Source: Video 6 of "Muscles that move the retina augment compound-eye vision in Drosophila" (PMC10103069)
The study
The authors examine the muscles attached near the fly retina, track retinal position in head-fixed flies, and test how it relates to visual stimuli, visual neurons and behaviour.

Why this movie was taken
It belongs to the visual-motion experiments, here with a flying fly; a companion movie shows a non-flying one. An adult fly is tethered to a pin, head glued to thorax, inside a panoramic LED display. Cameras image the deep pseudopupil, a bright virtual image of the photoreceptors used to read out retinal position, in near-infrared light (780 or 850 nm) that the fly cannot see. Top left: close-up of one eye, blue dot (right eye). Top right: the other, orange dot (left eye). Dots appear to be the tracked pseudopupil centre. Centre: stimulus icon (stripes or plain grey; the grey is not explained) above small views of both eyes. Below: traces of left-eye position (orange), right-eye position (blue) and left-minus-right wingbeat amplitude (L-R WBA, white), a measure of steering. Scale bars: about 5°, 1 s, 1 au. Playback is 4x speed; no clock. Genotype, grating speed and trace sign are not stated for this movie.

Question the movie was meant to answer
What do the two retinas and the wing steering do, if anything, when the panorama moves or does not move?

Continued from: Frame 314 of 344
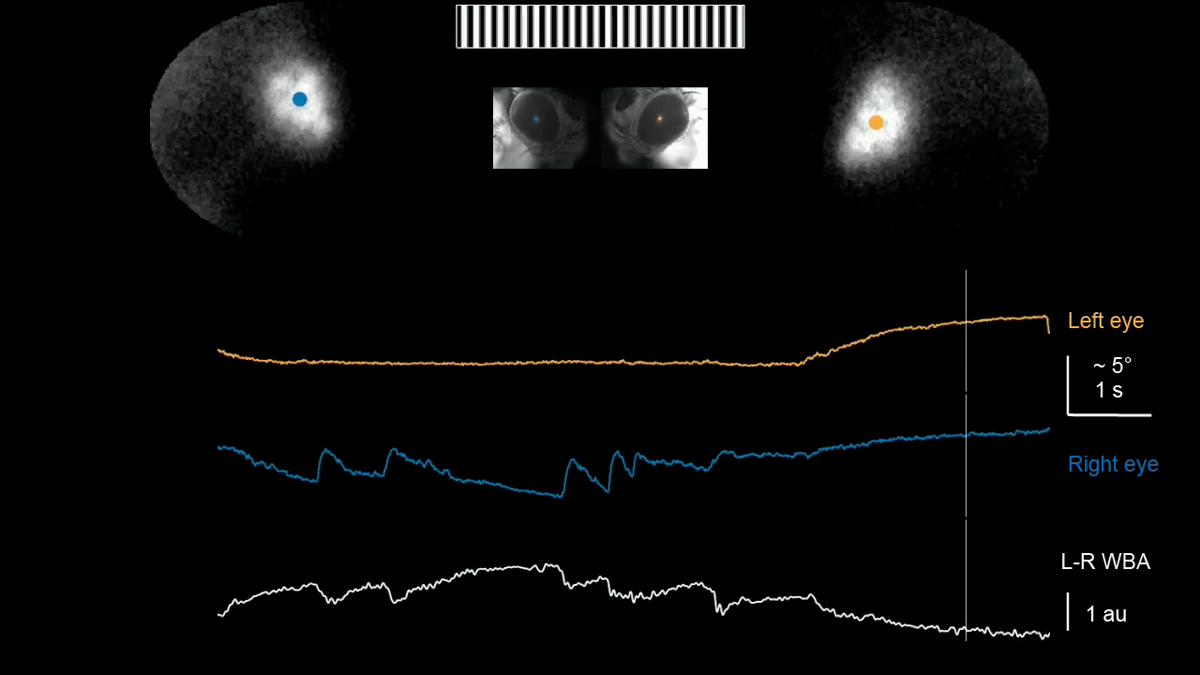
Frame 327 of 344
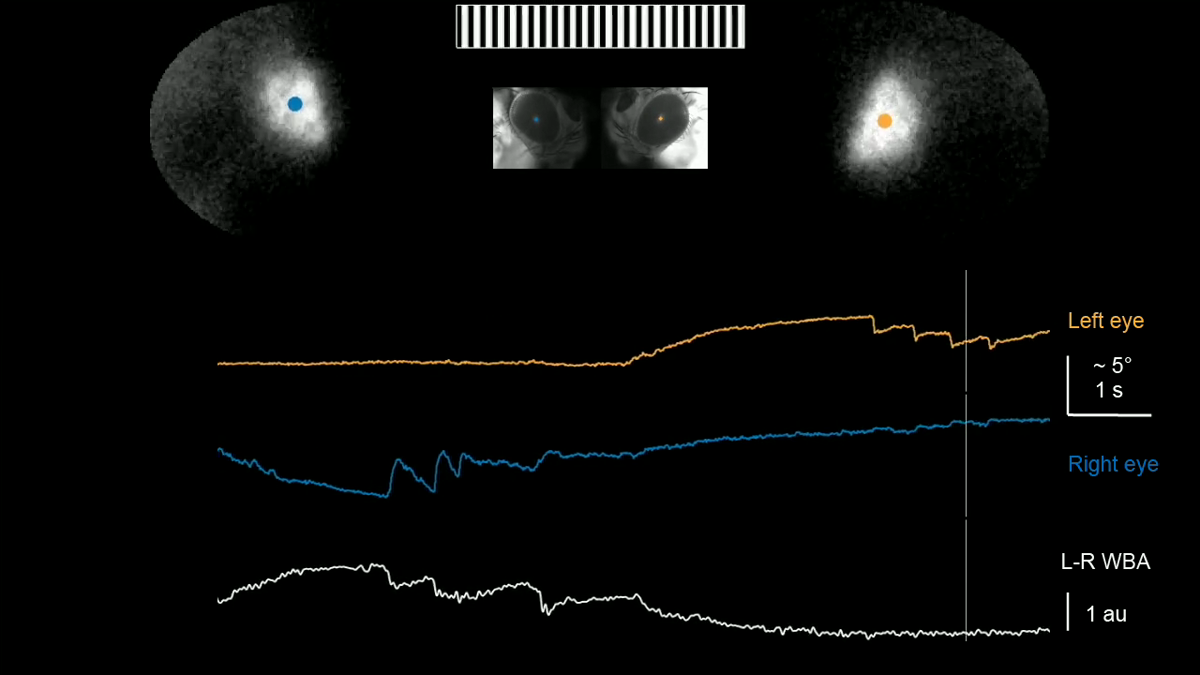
The left retina now resets faster than it can pursue, so it ratchets outward even though the stripes remain on. After creeping another 0.5° or so toward the midline, its pseudopupil snaps back about 1.3°, then about 1° twice more, at intervals of nearly 0.5 s. The slides between recover only about half a degree each, leaving it about 1.6° farther from the midline overall.

Each reset starts from a more outward position than the last, so a fixed position threshold cannot be the trigger. The interval matches the earlier, steeper sawtooth, suggesting a rhythmic reset command that, once started, depends little on pursuit speed. That weakens my idea that slow pursuit alone delayed the first reset.

Meanwhile the right retina moves about 1° farther from its midline, and much of that comes as small outward steps of roughly 0.2–0.4°, one at each left reset. The reset command therefore seems to reach both eyes here, but much more weakly on the right. Wingbeat difference stays level throughout, so the fly holds a steady turn while resets act mainly on the left eye's muscles.

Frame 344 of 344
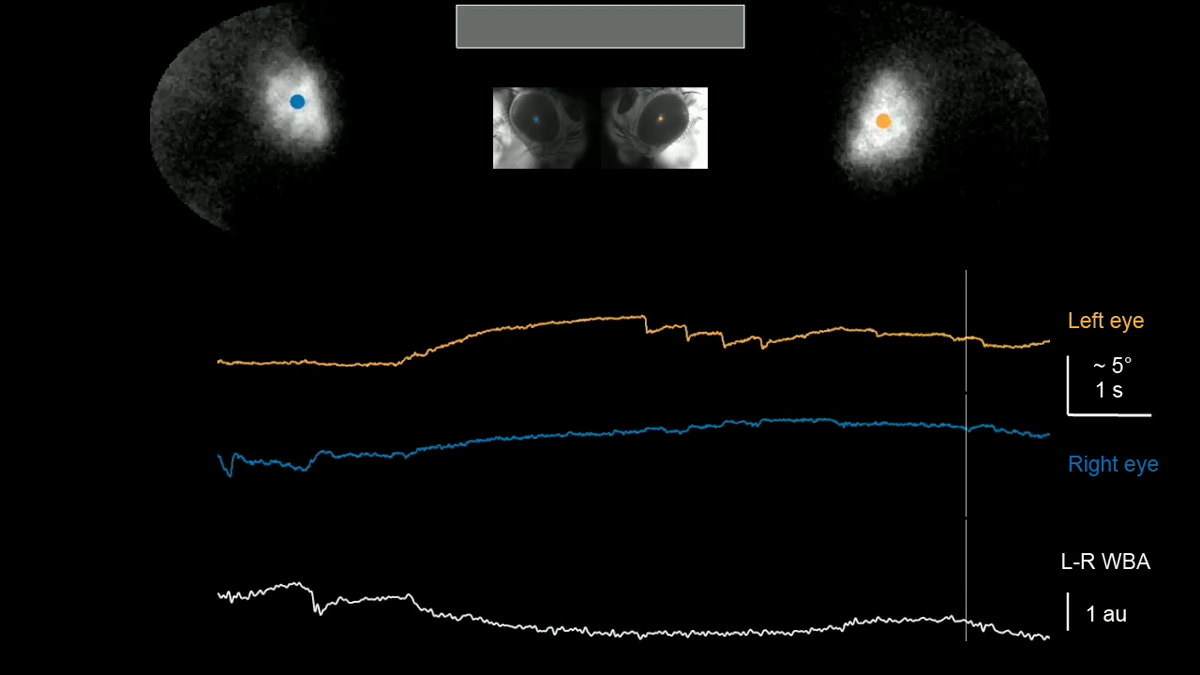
The left retina breaks out of its reset rhythm and pursuit regains the upper hand, then motion drive ends and both retinas relax only slightly. One more left reset of just under 1° occurs about 0.3 s into the interval. The retina then slides about 1.7° toward the midline for nearly a second without another reset while stripes remain, which weakens my suggestion that a rhythmic command runs on once started.

As grey appears, the left stops advancing and later slips back about 1° in small steps. The right, already on a plateau, retreats about 0.8° toward its midline. Both stay roughly 2° from where this epoch began, so residual muscle tone or viscoelastic tissue probably holds them. Wingbeat difference recovers about 0.4 au around motion offset, then levels off, keeping most of the turn.

Past the time line, wingbeat difference falls again and both retinas shift slightly. The movie ends before the icon can show whether motion or an internal command caused it.

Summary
Small muscles move each retina beneath its fixed lenses, shifting gaze in this tethered flying fly. The movie covers about 55 s of fly time (estimated from the trace scale bar, as there is no clock). Stripes drifted for about 5 s at roughly one cycle per second, separated by about 2 s of grey, and the icon shows their direction alternating from epoch to epoch.

In epochs beginning near 6, 20, 34 and 49 s, the left pseudopupil slid toward the midline, the right moved away from it, and wingbeat difference fell. In epochs near 13, 27 and 41 s, and in the one already running at the start, the grating and all three responses were reversed. Slow shifts were therefore conjugate but unequal: with fast steps left out, the eye moving toward the midline pursued more strongly in every epoch, and it made most of the snap-back resets, although the first left-favouring epoch was initially nearly balanced. In grey, the retinas mostly relaxed only partly while steering persisted. Paired steps during grey near 40 and 41 s were probably internally generated. Visual motion circuits probably drive eyes and wings in parallel, with fast commands added.

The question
The movie answers it for this fly. When stripes move, both retinas shift in the same rotational sense and wing steering changes with them, and all three reverse when the grating reverses; slow retinal drift is interrupted by resets. Frames 52, 133, 181, 274 and 314 show this best. If the icon shares the cameras' frontal view, as the unilateral-motion companion suggests, lens inversion (PMC8944591) makes both lines of sight follow the grating, and the stronger pursuit is to front-to-back motion. In grey, sustained pursuit usually stops, retinas usually retreat partly, and steering is largely held (frames 84, 123, 170, 344). Grey does not guarantee stillness, as frames 215, 256 and 304 show steps.

Companion movies add controls. A non-flying fly tracked 4–8° in both directions, almost without resets, and held position in grey. A flying fly facing stationary scenes still made fast steps, rarely in grey, several with stationary stripes, and often when the icon was black, so motion is not required for them. Grey here also removes the pattern, and one fly cannot establish generality or the circuit.

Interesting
1. Each retina tracks and resets more when led toward the midline (frames 146, 215, 304, 327). Front-to-back motion may drive its two muscles more strongly, or their leverage may differ. I am fairly sure of the pattern in this fly, unsure of the cause. In a non-flying fly, motion on one side moved only that eye, in both directions by broadly similar amounts. Repeating those monocular gratings in flight, with recordings from each muscle's motor neuron, would separate these.

2. Some fast steps coincide across both eyes and the wings (left resets near 8.5 and 21 s, and before frame 246; the grey-period steps in frame 256), while others are one-eyed. Optional shared commands could coordinate gaze and steering. Across the whole record, outward steps of either eye come with small other-eye and wing changes larger than at time-shifted controls, so I am fairly confident the link is not chance; body movement could still contribute. Descending-neuron recording and silencing would test the cause.

3. The retinas often settle in grey well short of their pre-epoch positions (frames 170, 344). Residual muscle tone or slow viscoelastic tissue could store the last pull. Because the non-flying fly held position even better, tone that fades partly in flight seems more likely than passive recoil alone. I am confident of the partial return, not its mechanism. Longer grey, muscle calcium imaging and abrupt motor-neuron silencing would distinguish them.

